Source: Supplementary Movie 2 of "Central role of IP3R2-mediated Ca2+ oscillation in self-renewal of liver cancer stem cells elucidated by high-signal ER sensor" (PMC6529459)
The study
The authors compare calcium signals in Hep-12, a human liver cancer line enriched in cancer stem cells, and Hep-11, a hepatocellular carcinoma line from the same patient. They apply several stimuli, including ATP and growth factors, and ask how calcium handling relates to stem-like behaviour.

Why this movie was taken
It shows cultured Hep-11 cells given 40 µM ATP, and is paired with a movie of Hep-12 cells given the same dose. One green channel is shown, by confocal microscopy. It is most probably Fluo-4, a dye that reports calcium in the cytosol and is brighter when calcium is higher; the movie caption does not name the indicator. The printed clock runs from 0 to 398 s over 399 frames, about 1 s apart. The moment of ATP addition is not stated. Scale bar, according to the caption, 20 µm.

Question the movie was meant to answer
Does calcium change in Hep-11 cells given ATP, in which cells, and with what time course?

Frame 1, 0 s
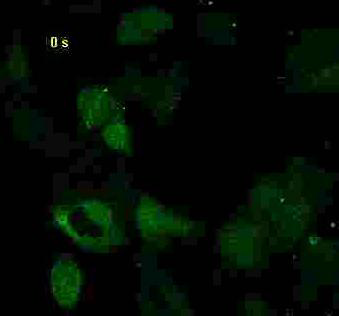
These Hep-11 cells are adherent carcinoma cells that normally hold cytosolic calcium near 100 nM, because SERCA pumps load it into the endoplasmic reticulum and plasma-membrane pumps expel it. In liver cells generally, extracellular ATP binds P2Y receptors, Gq activates phospholipase C, and the resulting IP3 opens receptors on the endoplasmic reticulum, releasing calcium within seconds. Emptied stores can then open Orai channels through STIM1, and P2X channels can admit calcium directly. The experiment asks which of these cells respond to 40 µM ATP, and whether they give one transient, oscillations or a plateau; the signal alone cannot identify the receptor or the calcium source.

The cells look to be at or near rest: several compact or elongated cells glow moderately, while many neighbours, including the cluster opposite them, are barely visible. With a single-wavelength dye, probably Fluo-4, these differences may reflect loading, thickness or focus as much as calcium, so each cell must serve as its own baseline. One ring-like profile surrounds a dark centre, probably a vacuole or a gap between cells, since Fluo-4 usually also enters nuclei. Because the time of ATP addition is unstated, one frame cannot prove that this is an unstimulated baseline.

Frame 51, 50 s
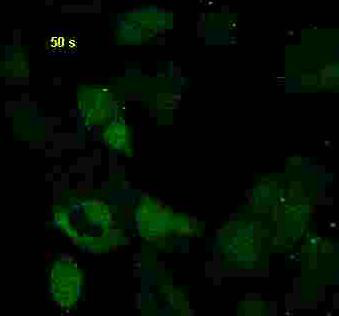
The Hep-11 cells hold cytosolic calcium steady through these 50 s: leak into the cytosol is apparently balanced by pumping back into the stores and out of the cell. Neither the brighter compact cells, the ring-shaped profile nor the dim cluster rises or falls beyond the small flicker of this heavily compressed recording, and no wave crosses a cell or passes between neighbours.

P2Y-driven release in other liver cells typically starts within seconds and lasts tens of seconds, so a response of that kind would probably have shown. The simplest reading is that ATP has not yet reached the cells, which strengthens the earlier view of this as baseline; a weak or delayed response to ATP already present remains possible. The bright cells stay bright and the dim ones dim, so their differences are not passing calcium spikes and more likely reflect dye loading, thickness or focus, although stable differences in resting calcium cannot be excluded.

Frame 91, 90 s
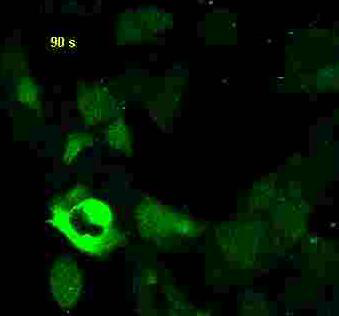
Hep-11 cells now release or admit calcium, beginning locally before whole cells fire. Calcium is flat until 83 s; then the tapered end of the ring's elongated neighbour brightens from 84 s and doubles by 88 s, the first clear rise in the field, while its body rises only modestly. The ring follows, at its outer tip at 89 s and over nearly its whole rim by 90 s, when two barely visible cells also light up, one between it and the compact pair, the other at the field's edge. The compact pair and triangular cell show no rise; the oval cell and dim cluster only creep upward.

A slow local rise before a full one suggests that few release or entry sites open first and stay below the threshold for regeneration. In other cells, global IP3-driven signals build from local puffs (PMC7253181), but P2X entry could look similar here.

Onset within seconds in separated cells suggests ATP has just arrived, supporting the baseline reading. Resting brightness does not predict responsiveness: the two newly lit cells held dye, so their dimness was not simply poor loading. The ring's centre stays much darker than its rim, favouring a vacuole or gap.

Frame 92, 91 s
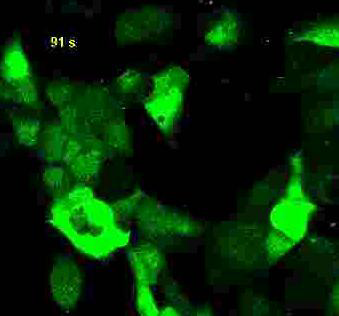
The Hep-11 response spreads to much of the field: cells on both sides of the empty gap raise calcium almost together. A cell in the formerly dim cluster now saturates along with its thin process, and the triangular, edge and forked cells brighten strongly. The small pale cells between the ring and the compact pair also switch on from near darkness. These outlines cannot have grown in a second; calcium has revealed dye-loaded cytoplasm already there. Responses separated by bare substrate favour ATP reaching cells through the medium over a wave relayed through junctions.

The two small cells that lit at 90 s stay up and are now simply joined by neighbours, so their early response was real. The ring's elongated neighbour holds its partial rise without firing, and the oval cell, upper compact cell and large cell of the cluster have hardly begun. This argues against a general illumination or focus change. They may have fewer receptors, emptier stores or a higher threshold.

The ring's centre brightens about tenfold from rest while staying dimmer than the rim, so it is not bare substrate; thin cytoplasm over or under a vacuole is likely, although blur from the rim could contribute.

Compression probably updated many cells at once, so true onsets may be staggered. Saturation hides peak calcium, and rapid onset still cannot separate P2Y release from P2X entry.

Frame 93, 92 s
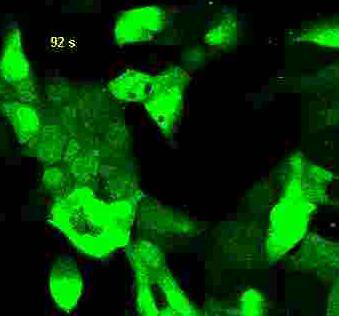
Hep-11 cells are still being recruited, so each cell crosses its own threshold for release or entry within a few seconds of its neighbours. The oval cell below the ring, which had hardly risen at 91 s, now fires, as do the compact cell near the upper edge, the small rounded cell below the large dim one, and the small cell touching the triangular one. The lower left-edge cell completes its rise. The oval cell was therefore late, not unresponsive. Such lags probably reflect local ATP arrival, receptor number or the time IP3 needs to reach threshold.

The oval cell is bright at its lower end and dimmer at the upper, as in a wave starting at one pole, but the straight boundary could be a compression block. In the lower left-edge cell, an oval core outshines its rim; this may be the nucleus, which calcium and dye can enter.

The small pale cells, lit since 91 s, hold an intermediate brightness far above their near-dark start. The compact pair among them has hardly changed, and the ring's elongated neighbour keeps its low partial rise, despite lying beside responders, so recruitment does not simply spread by contact. No responder has clearly recovered.

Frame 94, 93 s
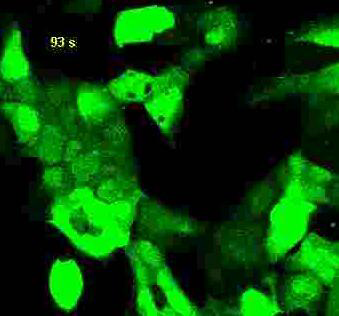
Hep-11 cells are still joining the response, and earlier responders keep filling. In the once-dim cluster, the broad cell beside the saturated one rises strongly within this second, a rounded cell below it appears with a core brighter than its rim, and an elongated cell across the gap brightens toward the field's edge. The upper cell of the compact pair also lights up in one patch; its lower partner has barely moved. The small pale cells around them stay at the intermediate level reached at 91-92 s, and the ring's elongated neighbour still holds its partial rise.

The oval cell's body is now saturated, but its upper end still lags. This order fits a calcium wave crossing the cell from its lower pole, regenerated by IP3 receptors, but thin cytoplasm at that end or block-wise updating could produce the same step, so direction is unproven.

The saturated cell's immediate neighbours differ sharply: those on its gap-facing side rise barely, if at all. This favours cell-specific thresholds, probably receptor number or IP3 sensitivity, over simple contact spread. Early responders remain high, with no clear recovery, though saturation could hide a small decline.

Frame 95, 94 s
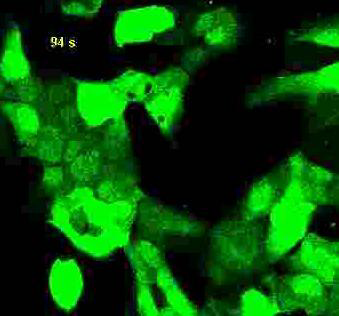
Hep-11 cells are still crossing their thresholds, and those that started a second ago are filling throughout. In the once-dim cluster, the gap-facing neighbour of the saturated cell now rises steeply, so it was late rather than weakly responsive, as I suggested at 93 s; the large dim cell farther along climbs only partway. A cell at the upper field edge also joins.

The upper cell of the compact pair, which had a bright patch at 93 s, is now saturated across its whole body. In the elongated cell across the gap, high calcium extends from the field-edge end toward the tip, which remains lowest. This graded spread suggests an intracellular wave, probably IP3 receptors sensitised by calcium from neighbouring sites, although a thinner tip and block-wise updating could mimic it.

The pair's lower cell and the ring's elongated neighbour have not fired, even beside saturated cells; the neighbour still holds the partial rise it began ten seconds ago. Recruitment into full firing thus spans at least 5 s, from 89 to 94 s, with no clear recovery yet.

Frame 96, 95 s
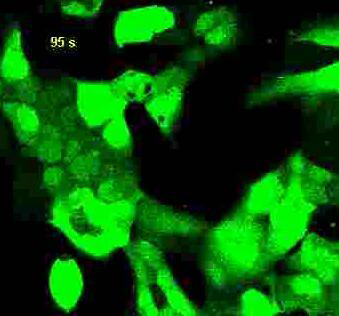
Hep-11 cells are still being recruited while some earlier responders are starting to clear calcium. In the once-dim cluster, the large cell that was only partly up at 94 s now rises steeply, and its gap-facing neighbour saturates. The lower cell of the compact pair now fires through most of its body. The large cell was therefore late rather than weak; its centre outshines its margin, probably because the nucleus and surrounding cytoplasm are thickest there.

These newest responders lie beside cells that fired earlier, so local relay by gap junctions or released ATP could add to the bath stimulus, more than I allowed before. Different lags would give the same order. The ring's elongated neighbour, on its partial plateau since about 88 s, begins a second, faster climb in its mid-body just as the large cell beyond its taper fires.

The small cell touching the triangular one, the saturated cell's thin process and the small pale cells look slightly dimmer. SERCA and plasma-membrane pumps may be overtaking release or entry, but a one-second dip could be compression flicker.

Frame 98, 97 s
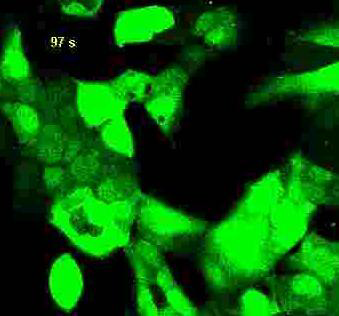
The ring's elongated neighbour, first to show a local rise but among the last to fire fully, now does so. From 95 s calcium climbs fastest in its middle, with the tapered end rising more slowly, then fills partway back toward the ring by 97 s, when the end against the ring is still unsaturated. This order suggests an intracellular wave, probably regenerated by sensitised IP3 receptors, and the slow local rise in the taper from 84 s may have been its foot. Because firing starts away from the ring, the ring is an unlikely trigger; relay from the large cell beyond the taper, which fired at 95 s, remains possible, as does a long intrinsic lag.

The lower cell of the compact pair fills to its pointed tip at 96 s, and the oval cell's upper tip also fills late, probably through delayed compression updating or a late-arriving wave.

The small cell touching the triangular one, the forked cells below the ring, the thin process and the small pale cells dim again. This continuing decline favours early clearance by SERCA and plasma-membrane pumps in some cells while others still rise.

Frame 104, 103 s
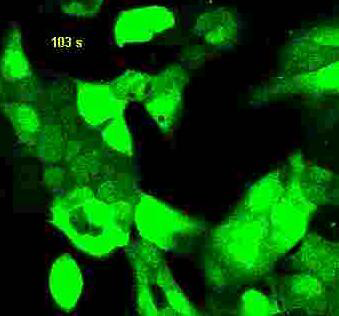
Hep-11 cells now pass from recruitment into recovery, each on its own schedule. The ring's elongated neighbour completes its rise at 98-99 s, when calcium fills the flank and the end against the ring. That taper-to-ring order strengthens the case for an intracellular wave. Its tapered end dims by 103 s, while the body stays saturated. Across the gap, a patch of cytoplasm beside the upper edge cell lights up only at 98-99 s, the latest responder seen, peaks at about 100 s and is already falling.

The large cell beyond the taper begins to decline, as do the tip side of the elongated cell across the gap and the small pale cells; the gap-facing neighbour has barely started. SERCA and plasma-membrane pumps are probably outpacing release or entry. Bright cores shrink inward, probably because thick centres stay above display saturation longest. The oval cell and pale-group pair remain saturated, perhaps through stronger release, continued entry or slower clearance, though clipping could hide early decline. No cell visibly fires a second time.

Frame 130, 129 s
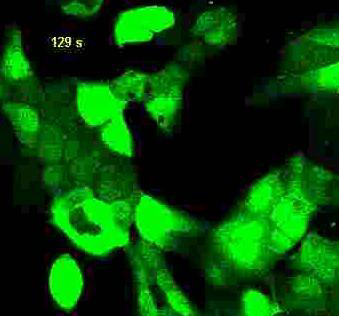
One Hep-11 cell fires a second time while the rest clear calcium slowly. The cytoplasm beside the upper edge cell across the gap, last to respond at 98-99 s, loses more than half its signal by 108-112 s, then brightens again to a lower peak at 115-118 s and declines gently. Its neighbours keep fading through this rebound, so focus or illumination is an unlikely cause. The second rise probably reflects renewed release through IP3 receptors once they recover from inactivation, or entry through Orai or P2X channels.

Elsewhere recovery is smooth, with no new recruitment. In the elongated cell across the gap, the saturated zone retreats from the tip toward the field edge. The triangular cell, forked cells and thin process also fade, and the first saturated cell of the once-dim cluster shows texture and a seam with its lower partner. The flat baseline before 83 s makes bleaching an unlikely main cause.

Rapid rises followed by lingering decline suggest that pumping only modestly exceeds continuing release or entry. Thin regions lose signal first, probably because they have more pump-bearing membrane per volume and fall below saturation sooner.

The oval cell's body, pale-group pair and upper compact cell remain saturated, so plateau and hidden decline are indistinguishable there. The ring's elongated neighbour dims mainly toward its taper, so late firing may mean late recovery.

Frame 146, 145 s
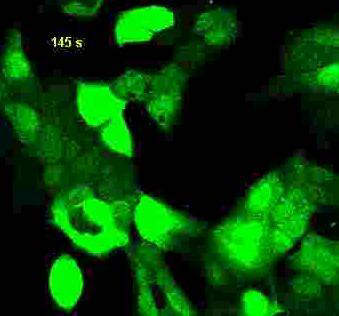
The Hep-11 cells keep clearing calcium smoothly, and none spikes in this interval, about 55 s after the main rise. Repetition has so far been limited to the single rebound of the late edge cell at 115-118 s, which argues against a shared rapid oscillation, but not against slower ones. The first saturated cell of the once-dim cluster and the triangular cell have now lost most of their saturated area. Parts of the ring and the tip side of the elongated cell across the gap also fade. The cluster's gap-facing neighbour and large cell, which fired seconds later, keep saturated cores, though their edges dim.

Within this cluster, the first to fire is recovering first, but a lag of a few seconds cannot explain so large a gap. The oval cell fired by 92 s and remains saturated, so the link between late firing and late recovery that I suggested at 129 s is weak. Pump capacity, continued entry and cell thickness probably matter more. Heavy dye loading could also prolong clipping and, by buffering calcium, slow its decline. The oval cell's body and pale-group pair still cannot be read as true plateaus; the upper compact cell's lower lobe is just beginning to leave saturation.

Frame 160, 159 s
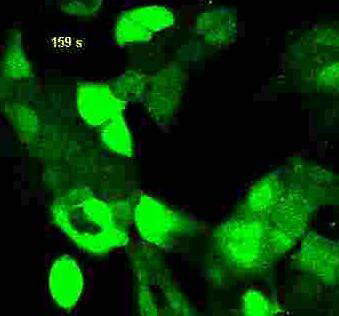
Hep-11 cells continue to clear calcium about 70 s after the main rise, with no second spike, and cells that kept bright cores are now giving them up. The triangular cell's last bright end fades into an evenly dim body by about 154 s. In the once-dim cluster, the large cell's saturated core breaks into texture, its gap-facing neighbour's core shrinks, and the patch at the field-edge end of the elongated cell across the gap dims. SERCA and plasma-membrane pumps are probably still modestly outpacing residual release or entry.

The upper compact cell now shows a thin dark seam, so I may have been wrong to call it one cell; two tightly apposed cells are likely, though a fold could look similar. The seam may mark calcium signal beginning to fall beneath the clipping, but one late compression update could also reveal it. The oval cell and most of the pale-group pair remain saturated, so slow decline and sustained entry remain indistinguishable there.

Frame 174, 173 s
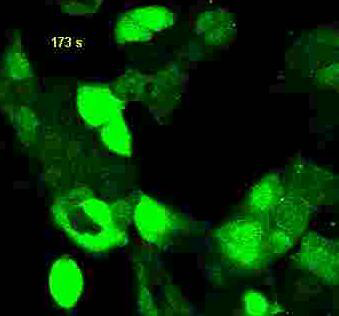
Hep-11 cells keep clearing calcium, and a cell that had been unreadable now joins the recovery. The upper compact cell falls below display saturation: its lower lobe, already partly unclipped at 159 s, leaves saturation almost entirely, and its upper lobe follows, leaving both textured by 173 s. Its signal was therefore not a fixed plateau. The seam persists throughout, so a single late compression update, which I allowed at 159 s, is now unlikely; two apposed cells or a fold remain possible.

The triangular and forked cells, and the elongated cell across the gap, fade further. In the once-dim cluster, cytoplasm around rounded cores dims, so the cores stand out. Some are probably nuclei: calcium leaves a nucleus mainly through its pores into the cytosol, but thickness or stronger dye signal there could look the same.

The ring's elongated neighbour retreats from its taper. The oval cell's body and pale-group pair stay mostly saturated, still ambiguous, although the oval cell's upper tip is dimming. No cell fires again in this interval.

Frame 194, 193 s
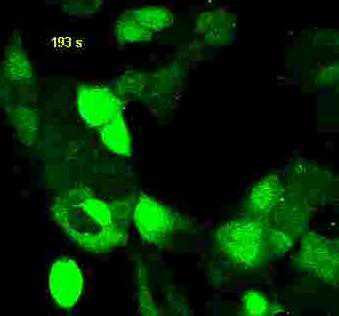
The Hep-11 cells keep clearing calcium about 100 s after the main rise, and the ring-shaped profile again shows two compartments. Its curved rim falls below saturation over these 20 s, while a compact, sharp-edged oval body beside the dark centre stays partly saturated. That body was already about twice as bright as the rim at rest, so its brightness now need not mean higher calcium. It is probably thicker cytoplasm or a nucleus pushed aside by a vacuole, with stronger dye signal, or a small separate cell pressed against the ring.

The upper compact cell dims further in both lobes. The ring's elongated neighbour loses saturation along its taper-facing and lower margins, so this late responder is now recovering too. The upper member of the pale-group pair dims slightly at its edge, the first hint of decline there, but its core and its partner remain clipped. In the oval cell the upper tip fades while the body stays clipped, a hint that the body's saturation hides a decline.

With no new spike, the smooth decline still fits pumps slowly outpacing residual release or entry.

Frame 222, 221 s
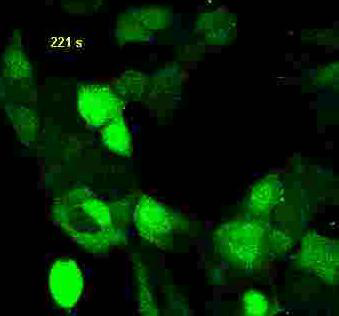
The Hep-11 cells keep lowering calcium about 130 s after the main rise, and most of the last clipped cells now show their recovery. In the pale-group pair, the upper cell loses saturation along its margins, clearly so from about 207 s, and its partner follows by 221 s. Their saturation therefore hid a late decline, not a fixed plateau, though it cannot show when that decline began. The ring's elongated neighbour also becomes textured through its body, and the upper compact cell fades evenly.

The sharp-edged body beside the ring's dark centre dims too, staying about twice as bright as the rim, close to its ratio at rest. Body and rim therefore probably carry similar calcium, and thickness or brighter dye signal explains the contrast. Calcium crosses the nuclear envelope without measurable delay in neurons (PMC1950097), so nuclear calcium lingering for a minute would be unexpected even if this is a nucleus.

Only the oval cell's body remains almost fully clipped, and its upper tip has dropped to about half its peak. Its smooth, compact outline suggests a thick or heavily loaded cell, but sustained entry or poor clearance remains possible. No cell fires again.

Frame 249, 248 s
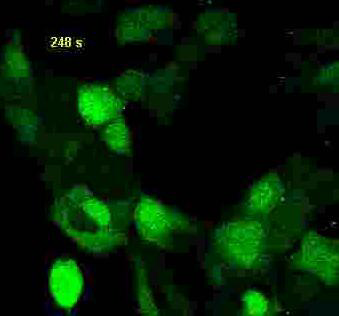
The Hep-11 cells keep lowering calcium about 160 s after the main rise, and neighbours given the same ATP do so at visibly different speeds. In the pale-group pair, the lower cell falls from near saturation at 226 s to an evenly dim, textured body by 248 s, while its upper partner fades mainly at its margins. The upper cell fired first, so recovery again does not follow firing order. The smaller lower cell may have more pump-bearing membrane per volume, stronger SERCA activity or less continuing entry; less dye or thickness would also bring it out of clipping sooner. Their divergence argues against tight coupling that would equalise calcium across the contact.

The oval cell's body, the last still clipped, becomes textured from its already faded upper end downward and loses much of its saturation between 235 and 248 s. It too is recovering slowly, and its thin upper end, dimmer even at rest, simply leaves clipping first.

The ring's rim levels off at about twice its resting signal, with the sharp-edged body still brighter. No cell fires again.

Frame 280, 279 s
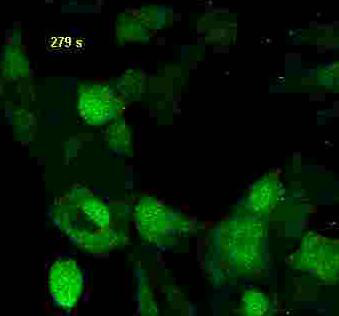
The Hep-11 cells keep lowering calcium about 190 s after the main rise, and the oval cell now clearly joins the recovery. Texture spreads through its body, which is almost wholly below clipping by 264 s and entirely so by 279 s, ruling out an indefinite plateau at that brightness. Its upper end is dimmest, but it was dimmest at rest too, so one calcium level falling throughout a cell of uneven thickness explains the gradient; SERCA and plasma-membrane pumps slowly outpace residual release or entry. This cell appears isolated, so calcium fed from touching neighbours is an unlikely reason for its slow recovery; heavy dye loading, thickness or sustained entry remain possible.

In the pale-group pair, the lower cell is back to its resting brightness by 274-279 s while its upper partner is still nearly three times its own. Such unequal loss under the same illumination argues against bleaching alone, although gradual dye export could contribute. The ring's elongated neighbour also dims further, and no cell fires again.

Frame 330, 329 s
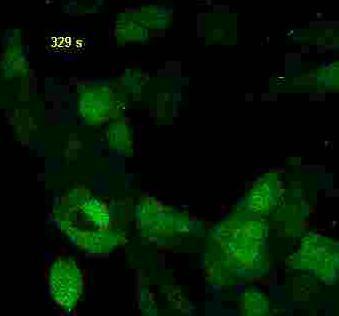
The Hep-11 cells are approaching the end of recovery about 240 s after the main rise, but not all toward their starting level. The ring's elongated neighbour loses its bright core mostly between 287 and 304 s, and its body then sits near rest. The upper pale-group cell dims progressively and approaches its lower partner, which is steady just below its own resting brightness. Their earlier divergence therefore looks largely like different clearance timing.

The ring's rim and the large cell's core are level at about twice and 2.6 times their own baselines, so pumping there probably balances leak plus residual entry at a raised plateau. Meanwhile the large cell's margins and the neighbour's taper brighten slowly, while the oval cell keeps fading. A weak second rise of calcium in this adjoining pair is one reading; slow spreading of the cells or a local focus change could also do it.

The ring's body and rim keep roughly their resting ratio, again fitting thickness or dye signal. These unequal changes argue against bleaching alone, and no cell fires again.

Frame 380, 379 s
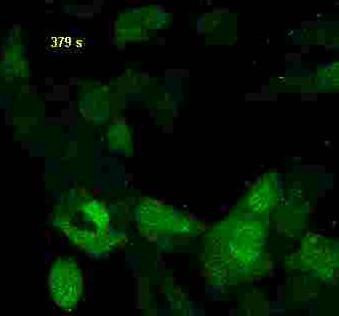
Two Hep-11 cells finish recovering late, while two adjoining cells rise a little again. The upper pale-group cell declines almost steadily, slightly faster from about 340 s, passes its own resting brightness at about 354 s and stops abruptly by 362 s, dimmer than its lower partner. A small rounded cell below the large cell fades to near its resting level.

Pumping against a constant leak should slow as calcium nears rest, so a steady fall with a sharp end suggests that residual release or entry was itself tapering off; a nonlinear dye and display could straighten such a curve. Ending about a fifth below rest means calcium undershoot or lost dye, and the movie cannot say which. The steady partner argues against bleaching or focus drift.

The elongated neighbour's taper, where calcium first rose at 84 s, brightens by nearly half until about 360 s and then holds; the margins of the adjoining large cell follow the same course. This may be renewed local release or entry in two touching cells, far weaker than the first response, though spreading or a local focus change remains possible. The oval cell dims slightly, and no cell fires fully again.

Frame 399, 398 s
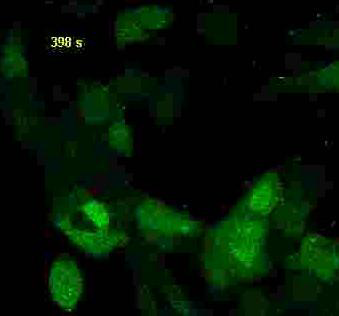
The Hep-11 cells end the recording in a near-steady state: SERCA and plasma-membrane pumps now roughly balance leak and any remaining entry. The ring's rim, the elongated neighbour's brightened taper, the oval cell and the large cell hold almost level, and the flickering core of the gap-facing neighbour is not a second spike.

That balance is not full rest everywhere. The triangular cell and the first saturated cell's lower partner are back at their starting brightness, and the pale-group pair lies 15-20% below its own. The ring's rim, the large cell and its gap-facing neighbour remain two to three times brighter than at rest, and the oval cell about one and a half times. This favours a low plateau in some cells, probably sustained by Orai or P2X entry or incomplete clearance, although changed cell shape could add to it.

Most visible Hep-11 cells therefore gave one ATP-associated rise, recruited mainly over 84-99 s and recovering over minutes at different rates. Only the late edge cell rose clearly twice, and none oscillated by 398 s. Clipping hides the peaks, and without calcium-free medium or receptor blockers, release and entry cannot be separated.

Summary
In liver cells generally, ATP can raise cytosolic calcium through P2Y receptors, IP3 and endoplasmic reticulum stores, or through P2X entry; pumps then restore it. These Hep-11 cells held calcium steady until about 83 s. The first change was local: the tapered end of the ring's elongated neighbour doubled over 84-88 s. The ring fired at 89-90 s, and most cells followed in a staggered burst by 99 s, on both sides of a cell-free gap. This favours ATP arriving through the medium, although local relay may have added to it. The elongated neighbour itself fired fully only at 95-99 s, filling from its middle toward the ring, which suggests an intracellular wave.

Recovery took minutes and varied from cell to cell. Thin processes and the triangular cell lost most of their signal by 159 s, while the oval cell's body stayed above display saturation until about 235-264 s. One late cell at the field's edge rose clearly twice, at 100 and 117 s. By 398 s most cells were nearly steady, but not all at their starting level. This movie cannot separate store release from entry. In another liver cancer line, Huh-7, the ATP response shrank but persisted without external calcium, and P2X agonists did nothing (PMC5514908).

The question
The movie answers the question largely. Calcium clearly rises in nearly all visible Hep-11 cells: compare 0 s with 93 and 129 s. Responders include the ring, oval, triangular and upper compact cells, the compact pair, the elongated cells and the once-dim cluster. The small pale cells between the compact pair and the ring are early responders, rising more than tenfold on the display at 90-92 s; they look weak only because they start nearly dark and do not clip. The time course is one rise over seconds and a decline over minutes (129, 221 and 398 s). Sustained oscillations are absent; the exception is the single rebound of the edge cell. The paired Hep-12 movie, read the same way, shows repeated spikes in many cells, so their absence here is not a limit of the recording.

ATP as the cause is probable but unproven, because the addition time is unstated and no vehicle control is shown. Clipping hides peaks, and compression blurs onset times.

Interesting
First, the elongated neighbour is the first cell to rise and among the last to fire. Its taper doubles from 84 s, holds a partial plateau, and the cell fires as the large cell beyond the taper does. Receptors or IP3-sensitive stores may be concentrated in the taper but stay below threshold, or the large cell may supply the final trigger. The same taper and the large cell's margins brighten slowly again late, until about 360 s. Confidence is high for the early rise and low for its cause; the late one could be spreading or focus. Faster uncompressed ratiometric imaging, gap-junction block, apyrase and local IP3 uncaging could discriminate.

Second, cells end at different levels relative to their own start. By 398 s the compact pair is 15-20% dimmer than at rest, the triangular cell is back to rest, and the ring's rim, the large cell and its gap-facing neighbour are two to three times brighter. This could mean calcium undershoot or dye loss in the pair, and residual entry elsewhere. The difference is fairly certain; its cause is not. Calcium-free medium, Orai or P2X blockers and a viability dye would test it.

Third, one edge cell falls by more than half and then rises again within 20 s while its neighbours only decline. This rebound shows that at least one Hep-11 cell can repeat a rise. Whether it is renewed release or entry is open; confidence is fairly high for the event, though two overlapping cells cannot be excluded. Store depletion and longer recording at lower doses would show whether Hep-11 cells can be pushed into oscillation.

